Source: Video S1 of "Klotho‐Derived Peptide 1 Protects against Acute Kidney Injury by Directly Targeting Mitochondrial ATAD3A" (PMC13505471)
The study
The authors use mouse models and cultured human kidney proximal tubular epithelial cells (HKC-8) to test what a 30-amino-acid peptide from the Klotho protein, KP1, does in kidney injury caused by the chemotherapy drug cisplatin (CDDP) or by ischemia, with a focus on mitochondria.

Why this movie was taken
It follows living HKC-8 cells exposed to cisplatin; by file order and legend this is the movie without KP1, and a companion movie shows cisplatin plus KP1. No treatment label is visible in the two frames checked. Imaging is label-free (40x objective), so grey levels are not a fluorescent marker. Single panel. The legend says an arrow marks mitochondria; no arrow is seen in the first or last frame. The printed clock runs from 00:00:00 to 37:30:00, read as hours:minutes:seconds (legend: 0-36 h); the frame interval is not stated. Scale bar 20 µm.

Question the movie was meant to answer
What do the mitochondria look like in cells exposed to cisplatin, and does their shape or arrangement change over time?

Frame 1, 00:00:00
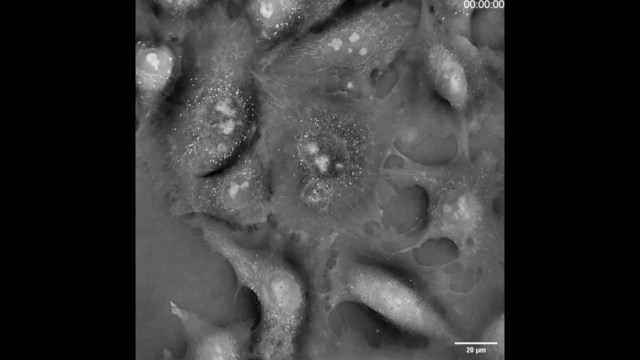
These are human proximal tubular epithelial cells, whose counterparts in the kidney reabsorb most of the filtered salt, glucose and amino acids. That work runs largely on ATP from mitochondria, which normally fuse and divide to keep a dynamic network. Proximal tubule cells also take up cisplatin readily. In other work the drug cross-links DNA, damages mitochondria, raises oxidants and tips the balance toward fission, ending in cell death. This movie asks whether mitochondrial shape changes under that stress, presumably without KP1 to counter it.

At the start the cells are alive-looking, attached and mostly well spread, in an incomplete sheet with open gaps crossed by thin processes. Without a label, contrast probably follows how densely material is packed: nuclei hold compact, dense nucleoli, and the thin cytoplasm of the flattest cells shows fine, winding threads, most likely mitochondria. They are clearest around the nucleus of the broad upper cell and above the large cell on the left, so at least some mitochondria are still elongated. The round, dense granules clustered around several nuclei are more likely lipid droplets or lysosomes than mitochondrial fragments. A few cells are thicker and spindle-shaped or rounded, hiding their mitochondria; one frame cannot say whether this is stress or ordinary variation.

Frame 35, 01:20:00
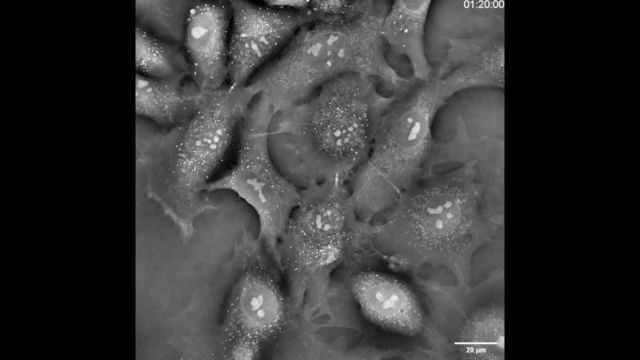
Two neighbouring cells, the large one on the left and the central one, complete mitosis, so cisplatin has not yet stopped the cycle in either. Both pull in from the substrate, trailing retraction fibres, and their nucleoli disappear. By 00:30 each is thick, with a denser band across its middle that is probably the metaphase plate. The left cell's chromosomes are in two separate masses by 00:40, and by 01:00 both cells are daughter pairs joined by thin bridges. The daughters then flatten, and several small nucleoli reappear in their nuclei as ribosomal gene transcription presumably resumes. This pace looks normal; in other work, cisplatin mostly arrests cells in S or G2, and these cells had probably passed those checkpoints.

Mitochondria keep winding threads in the broad upper cell, while the cell on the right has short rods around its nucleus. Its sharper focus now prevents calling that new fragmentation. Mitosis itself promotes fission, so short mitochondria in new daughters would not by themselves indicate drug injury.

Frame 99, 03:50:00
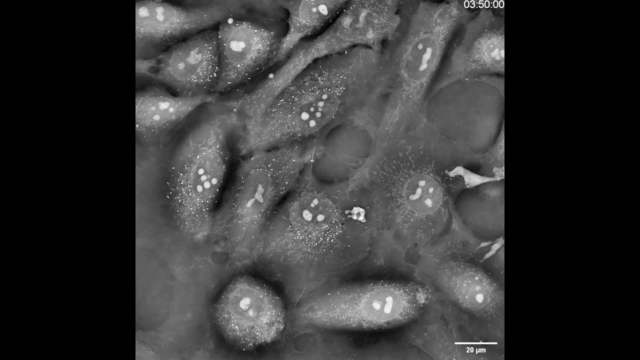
The cells are still mainly dividing, rebuilding and crawling; nearly four hours in, no cell clearly dies. Two more, at the lower-right and upper-right edges, probably divide. By 01:50 the lower-right cell fills its nucleus with thick, winding threads, most likely chromosomes condensing in prophase; it then rounds on retraction fibres and by 03:10 has flattened with several small nucleoli. The upper-right cell pulls in at 02:20, leaves the view and returns along its old fibres from 03:00, showing small nucleoli by about 03:30; its chromosomes were not seen.

In the daughters of the first two divisions, the small nucleoli become fewer or rounder. Fusion is normal after mitosis. Cisplatin need not be involved: at clinically relevant doses it left ribosomal RNA synthesis and nucleoli intact in a lung cancer line (PMC8131322). A small dense remnant, probably the midbody, persists between each pair; whether abscission is complete is unclear.

Winding mitochondrial threads emerge as the left daughter and the lower central daughter flatten. The right-hand cell keeps its rods, now fanned further from the nucleus, probably along microtubules. These cells show no clear shift to fragments. The broad upper cell stretches into a narrow migrating shape, making its network harder to trace.

The lower-left cell rounds and thickens but keeps its nucleoli, so early mitotic entry and stress retraction both remain possible. A dense clump beside the lower central daughter could be shed material or debris; that cell keeps spreading.

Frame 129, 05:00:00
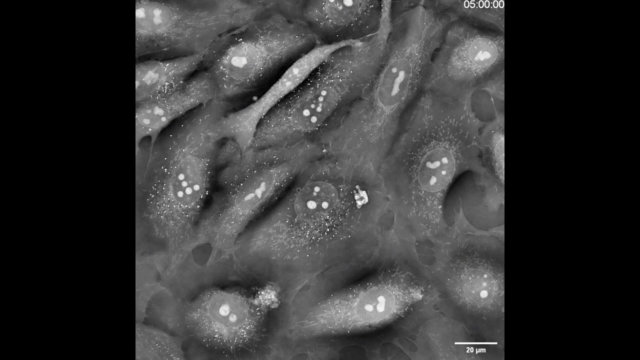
The upper cell that I read as migrating has probably divided, so its narrowing now looks like retraction before mitosis. By 04:10 its body is thick with no visible nucleoli, trailing a thin tail. By 04:40 a narrow cell flows back along that tail while a second mass sits at the top edge; by 05:00 a thin strand links the two and several small nucleoli appear in the returning cell. The chromosomes were not seen separating, but the order fits division, with the daughter respreading along old attachments through a forked, adhesive front.

The lower-left cell keeps its nucleoli throughout and flattens again, so it rounded temporarily without dividing. A granular, bleb-like clump gathers at its edge, perhaps retracted membrane or shed material; stress is possible, but death is not evident.

Elsewhere, spreading cells close the central gap. The right-hand cell keeps separate rods and the left daughter its threads, so mitochondria show no general shift to fragments.

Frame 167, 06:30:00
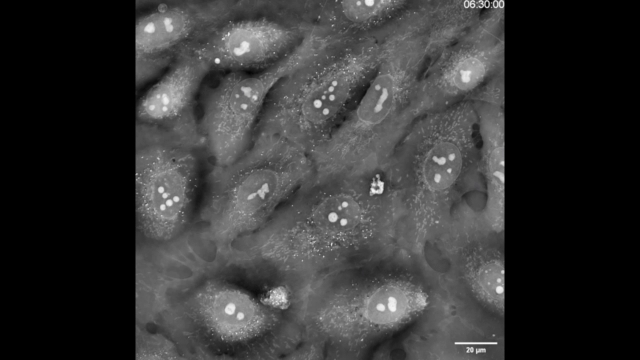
The newly returned upper daughter completes most of its respreading in about an hour and a half, so adhesion and actin-driven protrusion still work well after six hours of presumed cisplatin. Its forked front broadens into a lamella by 05:30, its nucleus rounds out, and its tail thins and shortens. The strand toward its presumed sister can no longer be traced, though abscission itself is not resolved. Its nucleoli grow into fewer, irregular bodies, as expected if ribosome production is restarting. Those of the left and lower central daughters remain round, which could reflect either postmitotic state or drug stress.

As the cell thins, winding threads and short rods appear around its nucleus; flattening has exposed them, so they need not be new. The right-hand cell keeps separate rods spread far along its cytoplasm as the gap beside it largely closes. Its far-left neighbour contracts and thickens but keeps its nucleoli, so stress and ordinary motility both remain possible. No cell clearly dies, and mitochondria still show no general fragmentation.

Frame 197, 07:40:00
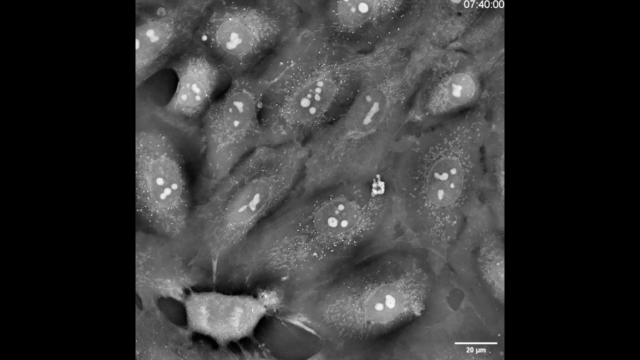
The lower-left cell enters and nearly completes chromosome segregation, so my earlier reading that it rounded without dividing holds only for that first episode. Its nucleoli shrink and fade between 06:50 and 07:10, as expected when rising CDK1 activity shuts down ribosomal gene transcription. By 07:30 the body is thick with a denser central band, probably aligned chromosomes, and by 07:40 two separate bands mark anaphase. The spindle checkpoint was therefore satisfied promptly. As the cell contracts, it reopens gaps and stays tethered by retraction fibres.

The upper daughter withdraws its tail, leaving a thin, beaded strand, while winding mitochondria persist beside its nucleus. Its far-left neighbour contracts further but retains nucleoli, so stress, motility or preparation for division all remain possible.

In the right-hand cell, mitochondria now look shorter, more curled and less aligned. This may be early local fission, though a focus change could contribute; threads elsewhere argue against general fragmentation.

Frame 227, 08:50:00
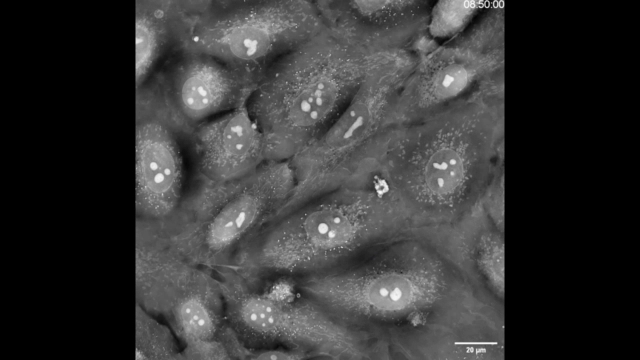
The lower-left cell finishes dividing, the sixth probable division here and again at a normal pace. Ten minutes after anaphase the actomyosin furrow has narrowed its middle to a thin bridge. By 08:00 small nucleoli are reappearing, so ribosomal transcription is probably restarting, and by 08:50 both daughters are flat with several round nucleoli each. A dense midbody-like remnant lies between them for a time; abscission is not resolved. Winding threads extend beside the right daughter, suggesting elongated mitochondria after mitosis, although an overlapping neighbour could own some.

Another cell, at the upper right edge, contracts from 08:10 and shows a dense central band at 08:20, probably a metaphase plate; its outcome is not yet visible. The far-left neighbour rounds further, then flattens with nucleoli intact, so it was not dividing.

The right-hand cell's mitochondria remain short and now crowd closer to the nucleus. This persistence modestly favours local fission, and perinuclear clustering can accompany stress, but threads elsewhere still argue against a general response. No cell clearly dies.

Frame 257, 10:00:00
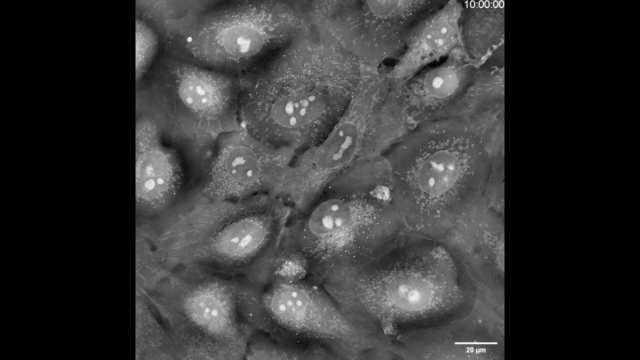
The upper-right cell probably completes a seventh division. At 09:00 it is compact, anchored by short feet and has no visible nucleoli; it then pushes a broad protrusion back over the substrate, and several small nucleoli appear from about 09:20 to 09:50. Chromosome separation was not seen and any sister lies outside the view, but the earlier dense band and this sequence fit mitotic exit. The small dark vacuole-like spaces in its cytoplasm may be fluid taken up during respreading, or stress.

The lower central daughter draws its mitochondria-rich cytoplasm from both ends into a dense cluster on one side of its nucleus. Inward transport along microtubules or retraction of the cell could do this; crowding hides whether fission accompanies it. Short rods and dots persist in the right-hand cell and are prominent in the broad upper-central and left-central cells, while the spindle-shaped cell between them keeps a winding network. Mitochondrial form therefore varies between cells, with possible local fragmentation but no uniform collapse. No cell clearly dies.

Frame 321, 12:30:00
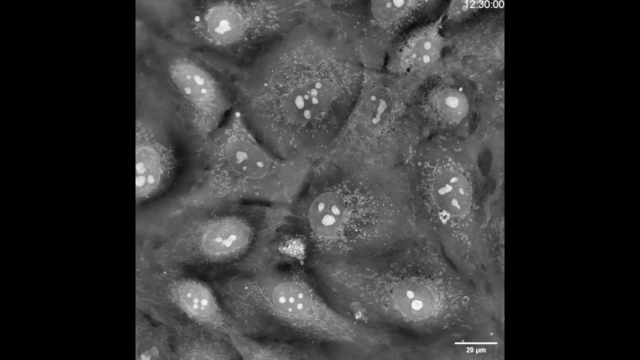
No cell in view enters mitosis during these two and a half hours, after about seven divisions in the first ten. This could be the start of cisplatin's S/G2 arrest, but the sample is too small to tell.

The lower central daughter disperses its mitochondrial cluster by 10:30, so the clustering was reversible. The spread mitochondria are mostly dots and short rods among small dark vacuoles. The spindle-shaped cell broadens, and by 12:30 its winding network is largely replaced by short pieces and similar vacuoles. Since flattening should make threads easier to see, this favours fission, though focus could contribute. Short rods now predominate in most flat cells.

The dense clump beside the lower central daughter reaches the right-hand cell by 10:40, then shrinks and becomes vacuolated beside its nucleus. Engulfment is possible, as injured tubular cells can clear debris through KIM-1, but the clump may simply lie on top. The cell below the vacuolated upper-right one contracts around its single large nucleolus, leaving dark spaces at its margin; it may be stressed, but no cell clearly dies.

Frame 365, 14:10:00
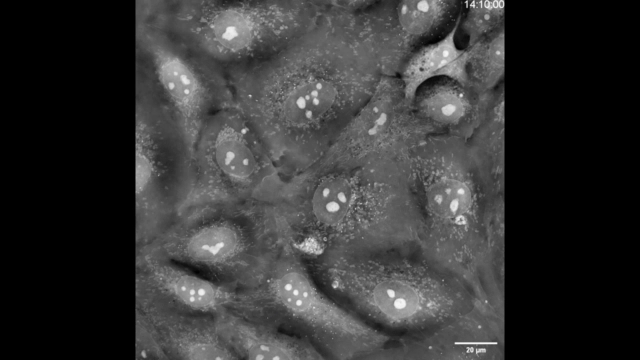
The vacuolated upper-right cell is contracting hard, the strongest possible sign of stress so far. It stays spread until about 13:30, is thicker by 13:50, and by 14:10 has drawn into a dense body held at a few points, with smoothly concave edges between them. That shape suggests actomyosin tension pulling against the remaining adhesions. Its nucleoli persist and it probably divided only five hours ago, so another mitosis is unlikely. Without blebbing or nuclear condensation, early death cannot be separated from reversible retraction. The cell below, which I noted contracting, stays compact beside the widening gap.

The left-central cell gathers many of its mitochondria into a cap on one side of its nucleus by 14:10. The lower central daughter's similar cluster was reversible, so this need not be damage. Dots and short rods still predominate, but aligned rods and a few threads remain in thin cytoplasm between the lower-left cells, so fragmentation is incomplete. No mitosis appears, extending the pause to about four hours.

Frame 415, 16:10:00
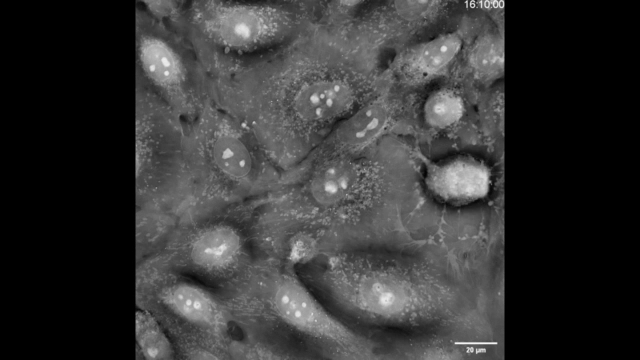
The right-hand cell enters mitosis. It contracts slowly at first and keeps its nucleoli and nuclear outline to 15:40. By 15:50 both are gone and thick, winding threads fill the nuclear area, most likely condensing chromosomes, with short mitochondrial rods scattered around them. Within the next twenty minutes it pulls into a dense body, leaving branched retraction fibres on the substrate, as the earlier dividing cells did. Curved dense bars at its centre at 16:00 are probably chromosomes; no metaphase plate is resolved and the outcome is not yet visible. The six-hour pause was therefore not a complete arrest, and this cell's mitochondria were already short well before entry.

The vacuolated upper-right cell releases its tension and respreads from about 14:50, so its contraction was reversible and not early death. The single-nucleolus cell below it rounds further but keeps its nucleolus. At the lower-left edge, a flat cell draws in between 15:30 and 16:00 and its cytoplasm turns coarse and granular; it keeps a nucleolus, so stress and early death both remain possible.

The left-central cell's mitochondrial cap loosens, while the lower central daughter keeps a dense crowd of dots and short rods beside its nucleus. Some aligned rods persist between the lower-left cells, so fragmentation remains uneven.

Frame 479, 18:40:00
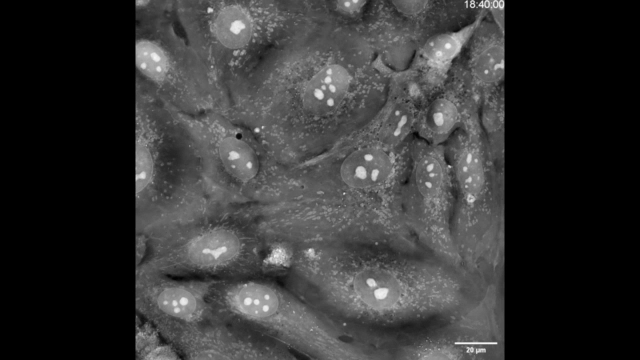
The right-hand cell completes its mitosis, the eighth probable division here, so cisplatin has not fully closed the cell cycle by 16 hours. By 16:20 it is two rounded bodies, and by 16:30 the daughters pull apart on a thin bridge with a dense midbody and re-adhere along the old retraction fibres. By 17:00 small nucleoli are back, and these later enlarge as the daughters flatten side by side. The midbody remnant persists, so abscission is unresolved. The ring-like dense body that lay beside the mother's nucleus travels with the outer daughter. Staying with the cell through rounding and division favours engulfment of the clump it met earlier, though firm surface attachment is not excluded.

Both daughters carry mainly dots and short rods nearly two hours after division. Delayed post-mitotic fusion could explain this, but their mother's mitochondria were already short. Non-dividing neighbours look similar, although fine threads remain around the lower-left cell.

The single-nucleolus cell respreads, so its rounding was reversible. The vacuolated upper-right cell contracts again into a tapered shape, opening a gap; repeated retraction suggests unstable adhesion, probably from stress.

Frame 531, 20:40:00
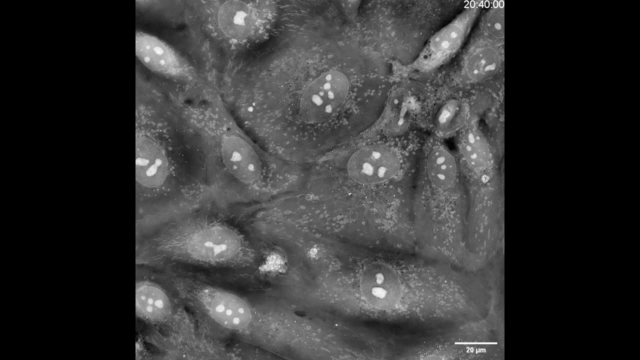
The striking feature now is how differently neighbouring cells hold their mitochondria under the same presumed exposure. The cell with the forked nucleolus, at lower left, keeps long threads radiating from its nucleus throughout, even as its body thickens and tapers. In the broad cytoplasm below the right-central nucleus, aligned rods give way to plumper ovals and dots, some bunched together. Fission with some swelling would fit, though focus could contribute. Drug uptake, cell-cycle position or fusion capacity may differ between cells.

The vacuolated upper-right cell pulls into a dense spindle, mostly by 19:40, and stays contracted with prominent vacuoles but intact nucleoli: sustained stress, without evidence of death. The single-nucleolus cell's nucleus narrows and its nucleolus elongates, probably squeezed by shifting neighbours. Beside it, a granular mass moves onto another cell's nucleus; it may be clustered organelles or shed material.

The last two daughters retain short mitochondria about four hours after division, making simple postmitotic delay less convincing. No new mitosis appears.

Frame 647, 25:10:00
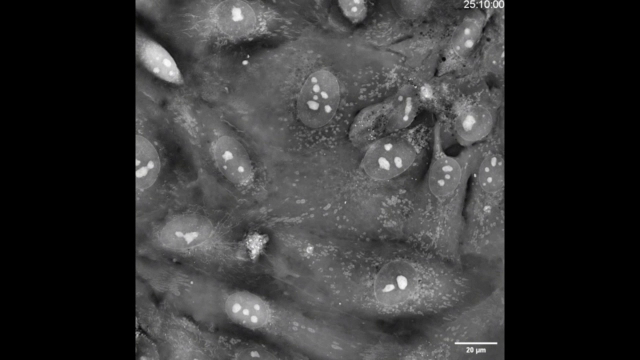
Mitochondrial form stays divided between neighbours at 25 hours. The forked-nucleolus cell keeps long threads even as it flattens and its nucleus moves left; by 24:30 many fan out behind it, as if still held along microtubules. The upper-left cell, mostly granular before, shows winding threads by 25:10, so fusion may still work there, although thinning or focus could simply reveal them. The right-central cell and the last two daughters keep short rods, ovals and dots, now over eight hours after that division.

The vacuolated upper-right cell thins again from about 21:00, its nucleus and nucleoli clear, and it stays narrow but spread to 25:10, so its long contraction was also reversible. The single-nucleolus cell's nucleus becomes round again, supporting temporary squeezing. Its neighbour with the rod-shaped nucleolus pushes out a curved, vacuole-filled lobe as gaps open nearby, suggesting weakened contacts or motility, and the granular mass slides off its nucleus. The lower-right nucleus turns nearly half a turn anticlockwise between 22:00 and 24:00, then about a third of a turn back, as its two nucleoli show; cytoskeletal forces probably drive this.

No mitosis is seen for more than eight hours, which fits cisplatin arrest better than before, though crowding could contribute. No cell clearly dies.

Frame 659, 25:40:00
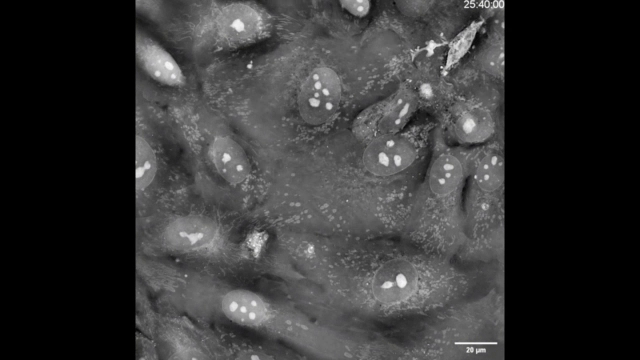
The vacuolated upper-right cell collapses and is probably dying, the clearest death so far in this field. After about four hours thin and spread, by 25:20 it has pulled in around a dense body, with vacuoles or small blebs along its margin. By 25:30 it is a shrunken spindle, and by 25:40 its nucleoli are no longer distinct, its interior is coarse and uneven, and its side lobe has thinned to a knotted, dense strand. Earlier contractions left the nucleoli intact; mitosis would normally give a smoother, rounder body. Shrinkage without swelling favours apoptosis, in which caspases and actomyosin dismantle the cell, but no nuclear fragments are resolved and other death routes remain possible. Repeated retraction may therefore have been failing recovery.

Its neighbours stay attached, and the gap beside the single-nucleolus cell narrows. Threads persist around the forked nucleolus, while short rods and ovals dominate elsewhere. Focus shifts make smaller mitochondrial changes unreliable, so death is not accompanied by a visible field-wide mitochondrial collapse.

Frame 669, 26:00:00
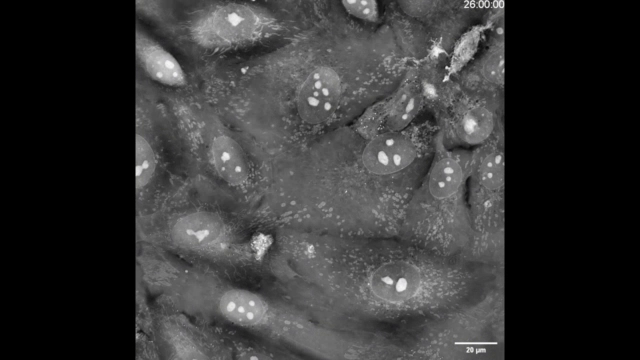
The upper-right cell is still collapsed at 26:00, which supports a dying cell more than one of its earlier reversible retractions. Its body remains a shrunken, coarse spindle without distinct nucleoli. Its surface is now rougher, and the knotted side lobe has drawn into a spiky clump on a thinner strand, as expected when a cell pulls away from its last adhesions. It has not visibly swollen or burst, and no nuclear fragments are resolved, so apoptosis remains only the likelier route. The smooth cell with clear nucleoli at 25:50 is no recovery: that view repeats the field as it was at about 24:10.

The upper-left cell shows longer threads fanning from its nucleus, and short rods and ovals persist around the lower-right nucleus. Mitochondrial form still differs between survivors, without field-wide collapse.

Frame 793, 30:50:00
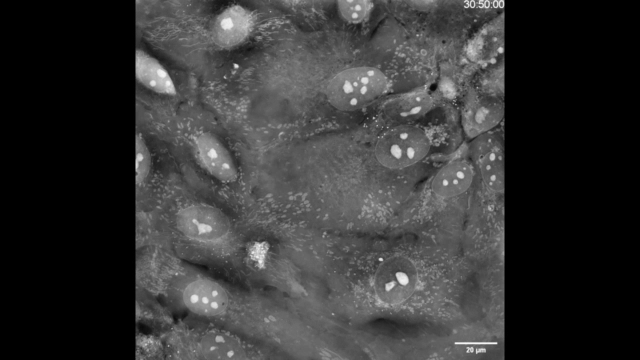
The upper-right cell swells after its collapse without regaining a recognisable nucleus, which fits a dying cell better than recovery. By 26:10 its shrunken spindle has begun to broaden into a thick, granular body, and by 26:50 its spiky side lobe is gone. It spreads no lamella and shows no clear nucleoli; by 30:50 it is a coarse crescent with rounded dense bodies along one edge. Apoptotic cells that are not cleared are known to swell and break up late. Recovery, or a neighbour spreading beneath it, is not excluded.

The upper-left cell keeps long threads that fan out on both sides of its nucleus, even as its centre thickens by 30:50. Short rods and ovals persist in the left-central and lower-right cells, so the difference between neighbours is lasting. In the three-nucleolus cell they gather in a cluster beside the nucleus.

The lower-right nucleus makes nearly two clockwise turns in these five hours, shown by its two unequal nucleoli. It moves in bursts, with pauses of up to an hour; dynein has a major role in such rotation in other cells (PMC6922317).

No new mitosis is visible, about fourteen hours after the last division, strengthening the case for arrest.

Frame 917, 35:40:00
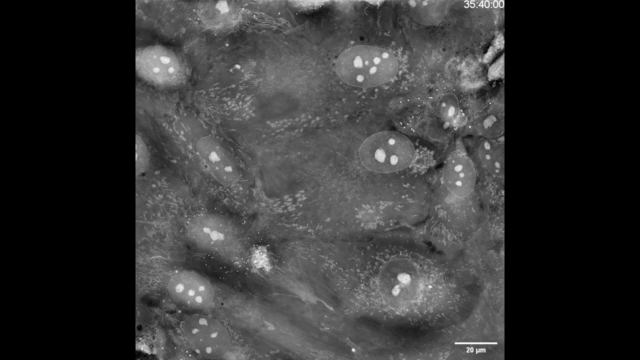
Under prolonged presumed cisplatin exposure, mitochondrial crowding and loss of cell spreading become more evident, but these changes remain uneven. The three-nucleolus cell keeps short mitochondria in a rosette beside its nucleus, compact by about 31:10, looser near 34:00 and tight again by 35:40, probably gathered around the centrosome by minus-end transport. By 35:40 the lower-right cell thickens and its mitochondria crowd the nucleus as fine dots, consistent with stress retraction plus fission, although focus contributes. Its nucleus still rotates clockwise, about one net turn in five hours with backward steps, so active motors probably still drive it. In contrast, the upper-left cell keeps its threads, and longer ones appear along the left-central nucleus as that cell thins.

The cell with the rod-shaped nucleolus rounds its squeezed nucleus by 34:50 while the nucleolus draws out into two bodies on a thin strand; the nucleus then appears folded or overlapped by granular material. At the upper right, the coarse mass persists. Beside it, a smooth cell with a visible nucleus at 35:30 collapses within ten minutes into dense slabs edged with bleb-like bumps, much as the first dying cell did. This is probably a second death, of a neighbour. No mitosis appears, about nineteen hours after the last division, as expected with sustained arrest.

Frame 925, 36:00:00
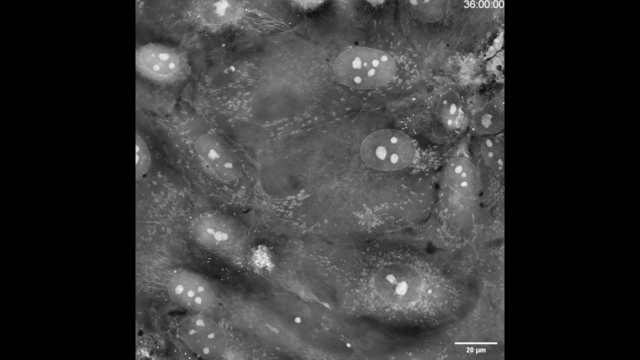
The mitochondrial rosette beside the three-nucleolus nucleus loosens within twenty minutes, so this crowding is dynamic rather than a fixed collapse. The compact ball opens by 35:50 and by 36:00 spreads outward as separate short rods and dots. Motors probably carry them away from the centrosome, or the cell is thinning there. They disperse without visibly joining into threads, so position recovers while the short form stays.

The lower-right nucleus turns about a quarter-turn clockwise, carrying its larger nucleolus from upper right to lower right. This is well above its average over the previous five hours, so the rotation comes in bursts. Active motors imply that this cell still has usable ATP despite its dotlike, crowded mitochondria.

At the upper right, the dense slabs lose their smooth outlines, a dark vacuole appears, and the adjoining mass becomes more granular. Continuing breakdown of dying cells fits, but retraction or respreading remains possible. The upper-left cell keeps its threads.

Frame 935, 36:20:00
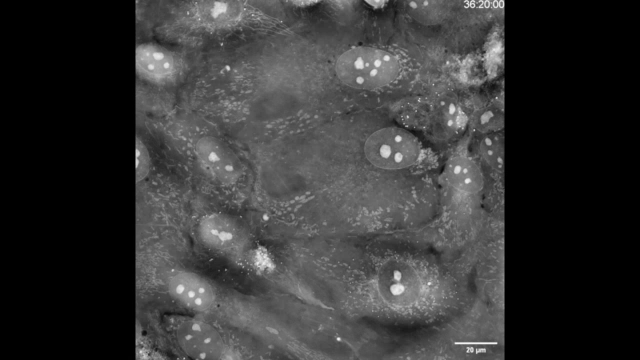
The lower-right nucleus keeps turning clockwise, about an eighth of a turn in twenty minutes, as its smaller nucleolus moves to the top and its larger one to the bottom. Two consecutive steps the same way show the burst continuing, though more slowly. The cell's motors must still have usable ATP, although its mitochondria remain fine dots crowded around the nucleus.

In the three-nucleolus cell, the mitochondria beside the nucleus draw closer together again while a star-like cluster further below loosens into a band of short rods. Crowding therefore varies within one cell. Longer curved rods appear beside the many-nucleolus nucleus above; fusion is possible, but thinning or focus could reveal them.

The upper-right slabs merge into a coarse granular mass, favouring continued breakdown without proving death. The displaced cells at 36:10 repeat the field as it was at about 29:00, so I do not count their brief changes as biology.

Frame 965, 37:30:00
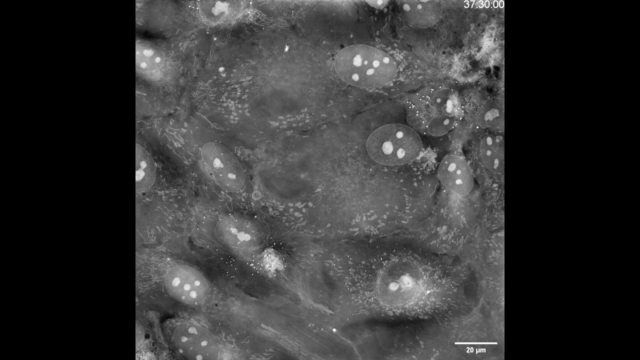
The lower-right nucleus keeps rotating clockwise, about three-quarters of a turn in seventy minutes as its larger nucleolus moves from the bottom, past the left side, to the upper right. The burst therefore continues well above the nucleus's longer-term average, and motors still work in a cell with dotlike, crowded mitochondria. The three-nucleolus cell's rosette loosens and tightens again without its short rods visibly becoming threads.

The nucleus with the rod-shaped nucleolus develops a sharply outlined lower lobe, holding one nucleolus, by 37:10. Deep folding or lobulation is likely, perhaps from cytoskeletal forces; early fragmentation is possible, but no chromatin condensation is evident. The upper-right mass becomes ragged and gains several dark vacuoles, favouring breakdown of dying cells.

By the end, short mitochondria predominate in many cells. The upper-left cell's threads look sparser at 37:30, although focus may contribute. Overall, cisplatin exposure accompanies uneven fragmentation and shifting perinuclear crowding, with no mitosis seen for about twenty-one hours; without an untreated control, cause remains unproven.

